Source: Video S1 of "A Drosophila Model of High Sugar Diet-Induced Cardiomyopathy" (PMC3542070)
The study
The authors keep adult Drosophila melanogaster on foods with different sugar content and test how diet, together with genes in several signalling and metabolic pathways, relates to heart function. The fly heart is a linear tube that pumps hemolymph in an open circulation.

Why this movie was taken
It is the control-diet recording in a set of heart movies. It shows the heart of a wild-type adult (w1118 in the associated figure) fed low-sucrose food (0.15 M sucrose) for three weeks after eclosion. The fly was dissected to expose the heart. This is a single-panel greyscale high-speed optical recording; no fluorescent marker is described for it. The methods give 100–140 frames per second for such recordings, but the exact rate here is not stated. The file has 738 frames. No clock or scale bar is visible, and image orientation is not stated. From such movies the authors measure heart period, diastolic and systolic diameters, fractional shortening and beat regularity.

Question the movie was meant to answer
How does the heart wall move over time in a fly on this diet: how often, how far and with what rhythm?

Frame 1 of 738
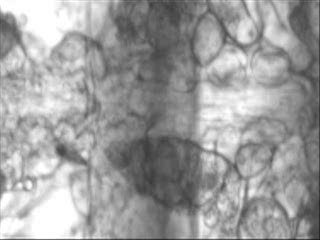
The adult fly heart is a muscular tube that pumps hemolymph along the body without closed vessels. Its wall is a single layer of paired cardiomyocytes, whose largely circumferential myofibrils squeeze the lumen in systole. In other work on flies, the beat is myogenic: calcium enters and is released from the sarcoplasmic reticulum, myosin pulls on actin, and relaxation follows as calcium is pumped back. Elastic recoil, alary muscles and suspending tissue help the tube reopen, and hemolymph enters through ostia.

Here the heart probably is the pale, finely streaked strip that crosses the darker band, flanked on both sides by large rounded cells, probably pericardial nephrocytes and fat body. The darker band and its long parallel edges are probably body wall behind or in front of the tube; contrast comes only from how tissue absorbs and bends light. A dark rounded mass on one flank could be fat or pericardial tissue, and I cannot identify it securely.

The strip is broad and pale, which would fit a relaxed, filled tube, but one frame cannot separate diastole from partial contraction. Three weeks of low-sucrose feeding should give the reference state: the following frames will test how often, how far and how regularly the tube moves, against which high-sugar hearts can be compared.

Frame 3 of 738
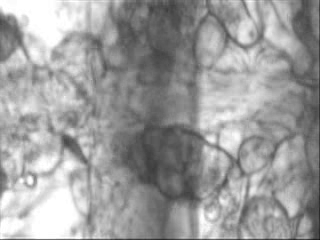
The heart has contracted abruptly and is already most of the way to full systole. The dark spindle-shaped strand on one flank lengthens and sharpens: one end stays fixed while the free end is drawn toward the streaked strip. The rounded mass and a neighbouring round cell on that flank move inward with it, by about three-quarters or more of the travel they reach in a full beat, and the oval cell on the opposite flank moves inward too. A shortening cardiomyocyte ring would pull attached pericardial cells, fat and suspensory strands in from both sides like this; a sideways drift would not. On the flank with the oval cell, two rounded cells give way to fan-like fibres, perhaps tissue tilted or stretched into focus by the pull.

The two ends are not equally far along. Near the oval cell the pale strip has already closed, while beyond the strand, at the other end, it has changed by less than half. The long parallel lines and the dark band stay still while tissue slides past them, as fixed body wall should. One beat cannot yet give rhythm or shortening.

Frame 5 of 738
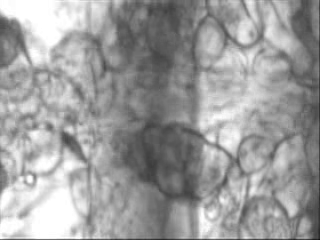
The heart is finishing its contraction: tissue on both flanks has moved a little farther toward the streaked strip and is now close to the full inward travel of a beat. On one flank the dark rounded mass, the neighbouring round cell and the free end of the spindle-shaped strand creep inward. On the other, the oval cell creeps inward as well. The largest change is at the far end of the tube beyond the strand, where the dark cell dips strongly toward the strip and the strip itself now closes. That end therefore contracts after the end near the oval cell, as expected if excitation passes from one cardiomyocyte to the next. Convergence from both sides fits ring-like shortening of the cardiomyocytes, with attached cells carried along.

At this late-closing end, round cells over or beside the tube come into clear outline. The wall's movement probably tilts or lifts these pericardial or fat cells through focus. Neither wall can be traced continuously, and relaxation has not yet brought the attached cells outward, so beat length and fractional shortening remain open.

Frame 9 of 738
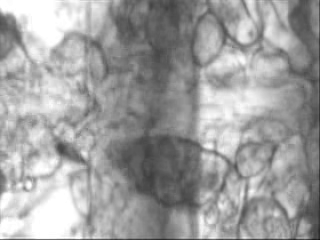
The heart now seems to be relaxing: its wall moves outward and the tube widens. On one flank the dark rounded mass, the neighbouring round cell and the free end of the spindle-shaped strand move away from the central strip, while on the other the oval cell and the dark cell at the far end retreat the opposite way. Such two-sided separation fits a refilling tube better than drift, and places the end of the contraction near the previous frame. It also supports the tube running across the fixed dark band.

Most of the outward movement comes early and then slows, as expected if calcium removal releases the myosin bridges and recoil and suspensory tissue pull the wall open. A clearer, paler strip between the flanks is probably opened lumen. Near one end, round cells give way to a V-shaped fold, perhaps a valve or ostial lip, or simply wall folded into focus. No full period can be measured yet.

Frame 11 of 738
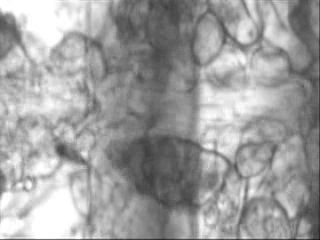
The heart is now close to fully relaxed, with the outward movement seen in the last note almost spent. The dark rounded mass, its neighbouring round cell and the oval cell on the opposite flank keep nearly the same positions. Only the spindle-shaped strand and the small cells beside it creep very slightly farther from the central strip, a shift too small to count as a new event.

A fast opening that tails off into near-stillness fits early diastole, when most cross-bridges have detached and recoil is coming into balance with the pull of the suspensory tissue. The cardiomyocytes are probably clearing the last calcium, although nothing here reports calcium directly. Fine texture in the strip between the flanks sharpens a little, perhaps wall settling into focus, but compression could do the same. This step probably covers only about one distinct image, so a brief pause cannot yet be called a diastolic plateau; the next inward movement will show how long the rest lasts.

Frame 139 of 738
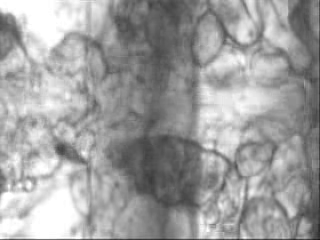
Twelve beats later, spaced fairly evenly at about 11 file frames, the heart returns to almost the same relaxed state. The dark rounded mass, oval cell and spindle-shaped strand lie nearly where they did before, so resting width shows no obvious drift and the muscle is still relaxing fully between beats.

The latest beat has a clear order. The tube rests, then contracts abruptly: the mass and strand are pulled inward while the pale strip narrows. The attached cells hold near this state briefly, reopen most of the way in one step, and then settle. The hold probably reflects sustained cross-bridge attachment before calcium is cleared. The two ends are out of step: the end near the oval cell is fully closed while the far end beyond the strand is only about two-thirds closed, and it has begun to reopen when the far end reaches full closure. This fits excitation spreading along coupled cardiomyocytes. The flank bearing the mass moves more than twice as far as the oval cell, perhaps because of uneven tethering.

Round cells replace the V-shaped fold during contraction, and the fold returns on relaxation. It therefore follows the beat, though a valve remains unproven. The file's true speed is unknown, so absolute rate stays open.

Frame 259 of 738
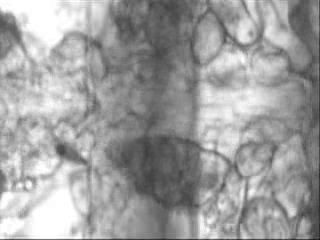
The heart is back at rest in almost the same shape as 120 frames earlier. The dark mass, the round cell beside it and the opposite oval cell regain their positions, so the tube's resting width shows no obvious drift. The cardiomyocytes still seem to clear calcium and detach their cross-bridges fully enough to refill, with no sign of residual tension building up.

Eleven beats fill this interval. Around frames 164 to 195 a brief disturbance crosses them: between contractions the oval cell rests slightly displaced along the tube and slightly inward, then returns over three or four beats, while the heart keeps beating at somewhat shorter intervals of about 10 file frames. A contraction of neighbouring body-wall, alary or longitudinal muscle would tug the heart like this, but the source is a guess.

The latest beat closes abruptly: the mass rises toward the strip, the free end of the spindle-shaped strand swings inward, and round cells replace the fold. An intermediate width appears during reopening because an image happened to fall midway; the contracted time, about a third of the cycle, matches other beats. The mass also shifts slightly along the tube during systole, probably through oblique tethers.

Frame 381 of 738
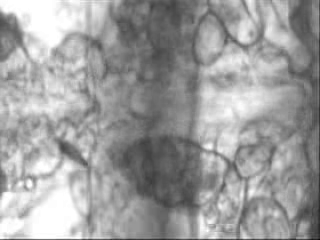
The heart has completed another contraction, but the tissue around it has not come back to its usual resting place. Eleven beats in this interval, about 11 file frames apart, ended in the normal resting shape; just before the latest one, the dark mass, spindle-shaped strand and opposite oval cell still matched it closely.

The cardiomyocytes then closed the tube abruptly, drawing the mass and strand inward, and most of the return was quick. The mass is now back at rest, yet the strand remains longer and thinner, the oval cell stays slightly inward, and the round cell beside the mass is displaced along the tube toward the strand while the oval cell is displaced the other way. Slow recoil alone would bring all of these outward together. A small, uneven tug on the preparation fits better, perhaps from longitudinal, alary or body-wall muscle contracting apart from the heartbeat; it resembles the disturbance seen about 200 frames earlier. Incomplete relaxation of part of the heart wall is also possible.

At 100–140 frames per second a cycle this short would be implausibly brief for a fly heart, so the file probably undersamples or retimes the original recording. Rhythm is even so far; true period stays unresolved.

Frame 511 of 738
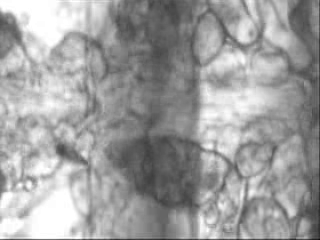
The heart has completed twelve more beats and is back at full rest. The displacement left at the previous frame faded over about four beats, without the heart missing a contraction: the spindle-shaped strand is again short and thick, and the dark mass, round cell and opposite oval cell sit where they did in earlier diastoles. The cardiomyocytes therefore still relax to the same width, with no visible sign of rising tone. Beats came slightly closer together just after the disturbance, about 10 file frames, then returned to about 11, so whatever tugged the tissue may also have nudged the pacemaker; the coarse sampling makes this tentative.

The latest beat closes abruptly, stays mostly contracted across two successive distinct images, then reopens mostly in one step and settles slowly. Whether such a hold is seen depends on where the images fall in the beat, because the contracted time hardly varies. The end near the oval cell again leads: it is already reopening while the far end beyond the strand reaches full closure.

Fine streaks in the reopened strip run along the tube. They probably mark the ventral longitudinal muscle known beneath the adult heart (PMC8623483), rather than the circumferential myofibrils that squeeze the lumen.

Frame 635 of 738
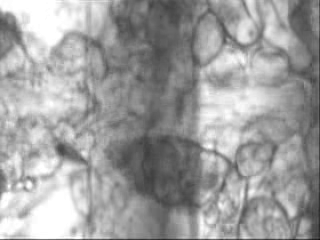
The heart keeps its resting tone and beat shape through eleven more beats, spaced about 11 file frames apart and slightly more slowly than before. Just before the latest contraction, the dark mass, spindle-shaped strand and opposite oval cell lay almost exactly where they did 124 frames earlier. In the current frame relaxation is almost finished, with the strand perhaps a trace thinner than at full rest.

The cardiomyocytes again close the tube abruptly, stay contracted across two distinct images, then reopen mostly in one step and settle slowly. The end near the oval cell closes first and the far end beyond the strand follows, as in the earlier beats. The contracted state lasts about a third of the cycle, with calcium probably sustaining cross-bridges before its removal.

A small dark, elongated body lies over or under the strip where it crosses the fixed band. It did not arrive suddenly: it emerged around frame 550 and darkened steadily over the following beats. Something slowly drifting or being pulled into focus, such as loose fat, a hemocyte or a tissue fold, would do this. Resting width and beat spacing show no clear effect.

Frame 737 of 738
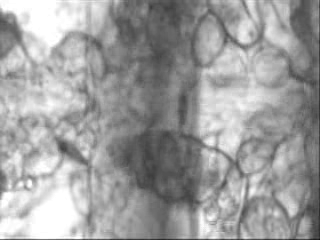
The heart ends the recording early in a new contraction, after again relaxing to its usual width: the dark mass, spindle-shaped strand and oval cell lay in their earlier resting positions just before this beat began. The mass is now nearly halfway inward and the strand has begun to thin and lengthen, so the tube is only partly closed.

The tube's two ends are not in step. Near the oval cell the strip is already about half changed and the neighbouring rounded cell has altered its outline, while the far end beyond the strand still shows the open, pale strip. In the preceding relaxation the oval-cell end also reopened first, while round cells still filled the far end. The same order holds in beat after beat, with the far end later by roughly 7% of a cycle in both closing and opening. A contraction wave passing between coupled cardiomyocytes explains this best, although tethering and tilt could shape it locally.

Around frames 665 to 680 the surrounding tissue was again tugged out of place and the strand stretched unusually far for two beats before recovering. Beats stayed about 11 file frames apart, so rhythm persisted; the rate in seconds remains unknown.

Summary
The adult fly heart is a myogenic tube. In other work on flies, calcium entry and release make its ring-like cardiomyocyte myofibrils squeeze the lumen, and calcium removal, recoil and suspending tissues reopen it. Here the tube probably runs across the fixed dark body-wall band, so attached cells on its two flanks report its movement.

The heart starts at rest, contracts at frames 3–5, reopens by frame 9 and settles by frame 11. It repeats this 67 times and ends early in another contraction (737). Each beat closes abruptly, stays contracted for about a third of the cycle, reopens fast, then settles slowly. The end near the oval cell closes and reopens before the far end beyond the strand. Resting positions return after each beat, so resting tone shows no lasting drift. Three times, near frames 170, 380 and 670, the surrounding tissue is tugged slightly out of place and recovers over about four beats. A small dark body emerges over the strip from about frame 550 and darkens until about 650. Times in seconds are unavailable because the file's rate is uncertain.

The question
The movie answers this partly. Rhythm is clearest: contractions begin every 11.0 file frames on average, with a spread of about 4%, part of which is coarse sampling. None is skipped. The local average drifts only between about 10.5 and 11.4 frames, being shortest near frames 170–200 and 385–410, around the first two tissue tugs. I see no arrhythmia. How often is known only in file frames; at 100–140 frames per second a beat would last about 0.1 s, implausibly brief, so the file is probably undersampled or retimed. How far is known only for attached tissue: the dark mass moves inward by about a tenth of its own width, and the oval cell opposite by less than half that distance. Neither wall can be traced, so diameters and fractional shortening are missing. No diet effect can be judged from this one heart.

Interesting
1. Contraction travels along the tube. The far end lags the oval-cell end by about 7% of the cycle in closing and in opening, and its later closure appears in all 67 beats. Conduction between coupled cardiomyocytes is the likely cause, though tethering or focus could alter local timing. The direction did not reverse in this recording, whereas intact flies show epochs of both anterograde and retrograde beats (PMC5362267). I am fairly confident of the order, but cannot name the leading end as anterior or posterior. Calcium imaging at several positions, at full frame rate, would test it.

2. Relaxation has a fast and a slow phase in beat after beat. Calcium removal and cross-bridge detachment could set the first, recoil and refilling the second. I am confident of the pattern, but not its cause. Simultaneous calcium and wall tracking, with SERCA knockdown or cut alary muscles, could separate them.

3. The three brief tugs displace opposite flanks in different directions along the tube, then fade while the heart keeps beating. Longitudinal, alary or body-wall muscle twitches, or incomplete local relaxation, could cause them. I am confident that they occur, not of their source. Labelled muscles imaged during such an event would decide. The fan-like fibres beside the tube, by contrast, simply follow the beat: they appear in contraction and give way to rounded outlines at rest.

